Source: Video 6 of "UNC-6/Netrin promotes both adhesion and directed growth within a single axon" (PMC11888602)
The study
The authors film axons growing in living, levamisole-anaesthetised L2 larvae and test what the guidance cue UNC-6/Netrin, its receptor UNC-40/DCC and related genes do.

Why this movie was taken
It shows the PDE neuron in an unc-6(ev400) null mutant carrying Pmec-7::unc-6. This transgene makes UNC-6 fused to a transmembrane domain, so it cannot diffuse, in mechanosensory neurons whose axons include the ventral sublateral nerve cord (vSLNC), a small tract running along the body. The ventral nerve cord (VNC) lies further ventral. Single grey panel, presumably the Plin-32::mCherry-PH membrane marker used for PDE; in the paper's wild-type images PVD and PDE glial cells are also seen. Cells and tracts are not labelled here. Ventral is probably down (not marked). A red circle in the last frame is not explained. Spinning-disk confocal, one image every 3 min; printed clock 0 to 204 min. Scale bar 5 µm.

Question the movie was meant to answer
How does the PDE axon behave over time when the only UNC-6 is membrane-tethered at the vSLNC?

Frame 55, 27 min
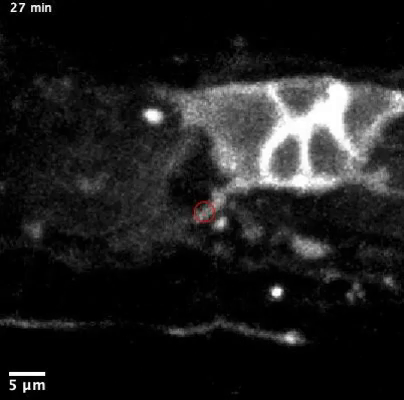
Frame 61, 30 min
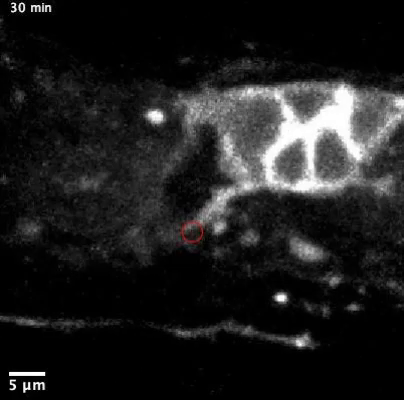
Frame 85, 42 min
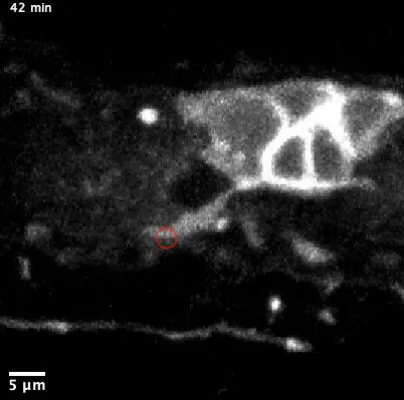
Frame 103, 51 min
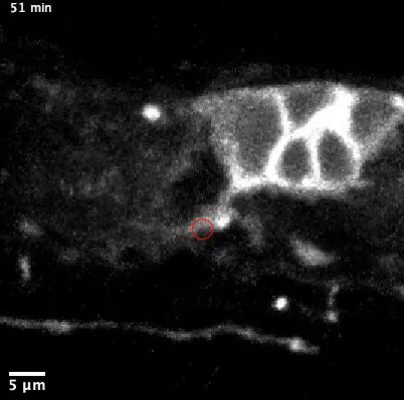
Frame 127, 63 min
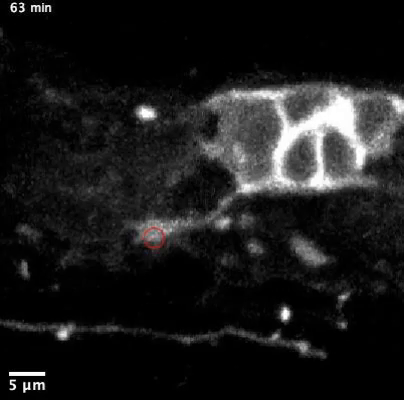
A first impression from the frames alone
Axon repeatedly returns to one level and explores sideways or dorsally from it, without growing further ventrally. Seen: after 69 min the lowest part of the shaft stays about 13-14 µm from the presumed VNC through a dorsal turn (99 min), a longitudinal rebuild (123 min), a climb (141 min), a withdrawal (171 min) and a new front (183-198 min). Inference: two readings fit. Tethered UNC-6 on the vSLNC may supply adhesion that holds the axon but no signal to leave toward the VNC. Or the axon lacks ventral bias and the level is set by a neighbouring cell. The first would separate an adhesive role from a directional role of Netrin. Against it, large dorsal departures happen freely and no cord is labelled.

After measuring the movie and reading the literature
Axon stays high, perhaps short of tethered Netrin
In one worm whose only Netrin is fixed to a small side nerve, the base of the growing axon keeps the same path for over two hours without reaching the main nerve cord, and that path may lie several micrometres short of the unlabelled Netrin-bearing nerve.

The test that would decide this, a labelled vSLNC in the same animal, cannot be run on this movie. Everything below concerns one axon.

Without diffusible Netrin, this axon explores widely and makes no progress to the ventral nerve cord (VNC). Its proximal trunk stays 13.5-15.0 µm from the bright ventral line in 16 of 16 sampled time points between 69 and 204 min, while trunk and line drift together. The tip climbs dorsally by 141 min and is back by 204 min. No process joined to the trunk is seen to approach the line, though some leave the frame. So the first reader's description is largely right, except that what is constant is the existing trunk, and the last front is slightly more ventral, 12.4-12.6 µm.

Whether tethered UNC-6 holds this trunk depends on where the tract lies. In Video 1 the wild-type axon pauses mostly 8.0-8.7 µm above the VNC and the null contacts a level about 4-5 µm above it; the authors' dashed lines in Figs 2A and 5B are about 3-6 µm apart. Animals differ in apparent size: cluster base to line is 18.6 µm here and about 20 µm in Video 1 wild type, but 12.5-14 µm in three others. Taken as a fraction, the trunk is at about 0.26, against 0.56-0.70 in all four animals compared. It also lacks the flat, bright collateral seen in Video 1 and the Fig 5B Pmec-7 example. Inference: the trunk probably lies several micrometres dorsal of the vSLNC. Rotation, or a misidentified line, could weaken this.

Level-holding also occurs in 2 of 3 animals lacking UNC-6 or UNC-40: the unc-6 null leaves and returns to one level, and the unc-40 axon settles along one (by eye). A held level alone is therefore not evidence of Netrin adhesion. A neighbouring cell margin remains possible, but no clear label step lies across the trunk and no consistent margin precedes it. Cause is untested throughout.

The paper already makes the broader claim from populations: tethered UNC-6 at the vSLNC restores stabilization (about 90%, n = 10, against about 50%, n = 18) but not ventral branch bias or arrival at the VNC. Endogenous transmembrane UNC-6 likewise leaves AVM and PVM ventral guidance like the null. The lack of ventral progress is thus expected. What remains is a caution that this single movie, judged by position and shape, is not clear evidence of vSLNC adhesion. It does not contradict the scored data.

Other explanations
1. Tethered UNC-6 holds the axon by adhesion at the vSLNC (about 22%). For: stabilization about 50% (n = 18) in the null and about 90% (n = 10) with Pmec-7 (Fig 5C), and the trunk persists 135 min. Against: position and shape, free dorsal departures, and level-holding in unc-6 and unc-40 animals. Untested: tract contact.
2. A neighbouring cell margin sets the level (about 10%; may add to the best explanation). For: the axon outlines an oval area. Against: intensity 1-2 µm dorsal and ventral of the trunk is nearly equal (34.7 vs 32.1; 29.1 vs 25.6) and no consistent margin precedes the axon. A margin without label would be missed.
3. Rotation, projection or a misidentified ventral line (about 8%). For: cluster-to-line distance varies 12.5-20 µm between animals; the line fades between x about 55 and 145. Against: the fractional position differs too.
Also untested: whether the transgene is expressed well in this individual.
Drift and splice artefacts are rejected for trunk constancy.

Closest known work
PMC11888602 (opened; source, nearest): same strain and the adhesion/direction split. Left as new: only the remark that this one axon's trunk seems dorsal of the expected vSLNC level. 
PMC11864753 (passages opened): Insight restating that tethered Netrin restores stabilization at the intermediate target but not later steps. 
PMC11760026 (passages opened): genome-edited transmembrane UNC-6 leaves AVM/PVM ventral guidance resembling the null; same loss of ventral direction, in other neurons, tethered at endogenous sources; PDE time-lapse was not seen in the passages read. 
PMC3863414 (search listing only, not opened): stochastic UNC-40 outgrowth activity in HSN; a lead only.

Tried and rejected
Drift or thresholding as the source of constancy: rejected, trunk and line move together. Low ridge values at y 243-250: a bead, not axon. Trunk as the edge of a labelled cell: no clear step across it and no consistent earlier edge; the 99-129 min outside signal and late values are contaminated by axon. Equal animal size as a control: holds for Video 1 wild type only, so replaced by fractional position, partly by eye. Videos 7 and 8 for vSLNC spacing: not used, since Video 7 has no clear VNC and Video 8's bright line could be either tract. Faint line at y 262-264 as vSLNC: too weak to use as evidence.

